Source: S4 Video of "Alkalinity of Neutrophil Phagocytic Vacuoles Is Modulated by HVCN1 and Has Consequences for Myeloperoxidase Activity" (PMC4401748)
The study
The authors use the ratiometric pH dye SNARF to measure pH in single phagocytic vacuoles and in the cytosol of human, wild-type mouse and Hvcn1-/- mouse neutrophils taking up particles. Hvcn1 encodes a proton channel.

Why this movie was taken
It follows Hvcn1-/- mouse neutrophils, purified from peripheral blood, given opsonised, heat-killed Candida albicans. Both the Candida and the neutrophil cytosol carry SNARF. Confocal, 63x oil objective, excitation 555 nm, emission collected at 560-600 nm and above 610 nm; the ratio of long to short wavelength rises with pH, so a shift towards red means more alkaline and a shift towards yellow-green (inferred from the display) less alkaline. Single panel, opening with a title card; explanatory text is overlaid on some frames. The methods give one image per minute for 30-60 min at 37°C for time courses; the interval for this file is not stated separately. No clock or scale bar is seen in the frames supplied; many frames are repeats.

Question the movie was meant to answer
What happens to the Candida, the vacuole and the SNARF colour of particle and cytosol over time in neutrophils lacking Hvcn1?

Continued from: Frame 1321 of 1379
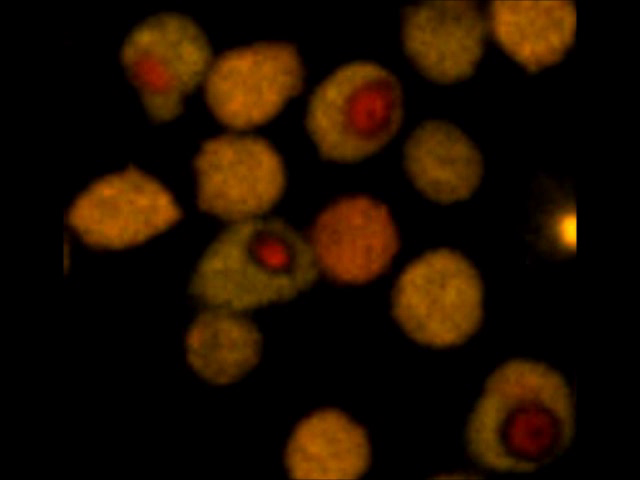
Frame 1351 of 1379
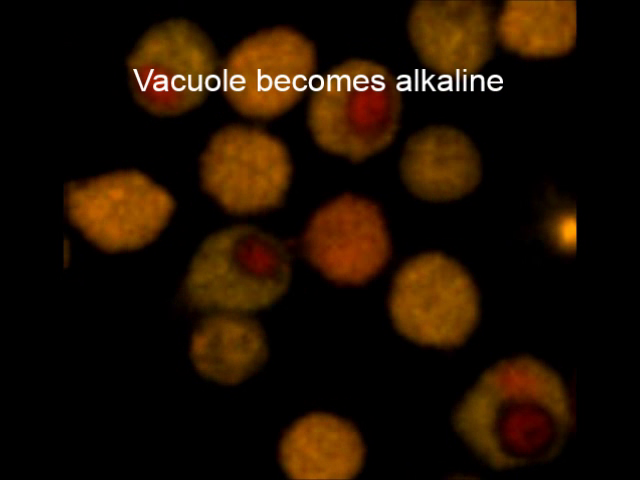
The neighbouring Hvcn1-/- neutrophil keeps the re-engulfed Candida strongly alkaline, matching the authors' overlay, while its own cytosol stays low-ratio. This is the pattern expected if NOX2 is consuming protons in the new vacuole and leaving others behind. The yeast dims without losing its high ratio, more likely a shift in depth than a pH change.

As this cell draws back from the releasing neutrophil, a faint, high-ratio strand remains between them. It is probably a stretched membrane tether holding some of the releasing cell's alkaline cytosol. Such adhesion keeps close cell-to-cell transfer possible, but does not prove it. The releasing cell remains round and SNARF-filled, so it still shows no lysis. Its cytosol is still well above its neighbours in ratio, although it has come down from its peak while the vacuole was swollen, so any return to normal pH is slow and incomplete.

In the third neutrophil, the blurred patch beside the older alkaline vacuole becomes more distinctly high-ratio, which supports a second uptake now alkalinising, though sharper focus may contribute. The yeast at the far edge, whether once engulfed or always free, stays low-ratio.

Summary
A neutrophil encloses a particle, and NOX2 then passes electrons into the vacuole, consuming protons there and leaving others in the cytosol. Hvcn1 normally carries compensating protons; without it, other ions probably balance more of the charge and draw in water. Times are frame numbers, as no clock is shown; the file holds 44 distinct images, one per 30 frames.

The central Hvcn1-/- cell contacted Candida by about 121. Its cytosol acidified by 181-211 and then held, while its vacuole became alkaline (211-271) and swelled (271-331), showing a still larger section by 631-691. Its cytosol recovered to its neighbours' level by about 541, passed it by 631-691 and climbed until 991, while the vacuole stayed alkaline. The swollen vacuole vanished abruptly between 991 and 1021, and the yeast, still inside, fell towards the ratio of free Candida by 1141. By 1321 the intact cell had released it; a neighbour enclosed it, acidified its own cytosol and made the yeast alkaline again. Other neutrophils repeated the early sequence, including one at 901-961. Clearly free Candida stayed low-ratio throughout.

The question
In Hvcn1-/- neutrophils, enclosed Candida became strongly alkaline, several vacuoles swelled, and host cytosol generally acidified early. Frames 181-331, 901-961 and 1291-1351 show this clearly. In the one cell followed through release, the cytosol later recovered and became alkaline (541-991), while the yeast lost its alkalinity before leaving (1021-1291). A particle at the far edge may also have lost its alkalinity (991-1051), but a free yeast replacing it cannot be excluded.

The movie answers the descriptive question clearly for uptake and partly for release, because the exit itself was not caught. It cannot by itself show that losing Hvcn1 caused these changes: it has no wild-type comparison, absolute pH calibration or NOX2 measurement, and vacuole volume is uncertain from one optical plane. The companion movie of human neutrophils shows tighter vacuoles and a less extreme shift than the companion Hvcn1-/- movie, but species differs too. In related work with this dye, vacuoles were about pH 7.4-8.0 in wild-type mouse neutrophils and about 9 to 11 without Hvcn1 (PMC5329019).

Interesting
1. The central cell's cytosol overshot its particle-free neighbours and stayed above them after release, easing only partly. Proton extrusion may outlast NOX2, or base or medium may have entered; Na+/H+ exchange is active enough in Hv1-deficient neutrophils to mask acidification (PMC7961965). The authors describe sudden cytosolic alkalinisation in only a small number of cells in the companion movie, so it may not be typical. I am confident of the ratio shift, not its cause. Inhibit Na+/H+ exchange or NOX2 after uptake, with calibrated SNARF and a membrane-integrity dye.

2. The vacuole collapsed and its yeast lost alkalinity well before expulsion, without obvious lysis, and a neighbour re-engulfed it. The vacuole may have opened to the medium first. The order is fairly certain, the opening moderately so; direct cell-to-cell transfer remains possible. Test with fast three-dimensional imaging, a membrane label and an impermeant dye in the medium.

3. Alkalinisation preceded major swelling, and the second neutrophil's vacuole stayed tight while strongly alkaline (931-1141). Its yeast made most of its shift within one image interval. Proton consumption and water entry may therefore be separable. I am moderately sure, given single-plane imaging. Measure three-dimensional volume alongside pH while altering external osmolarity or blocking potassium or chloride channels.

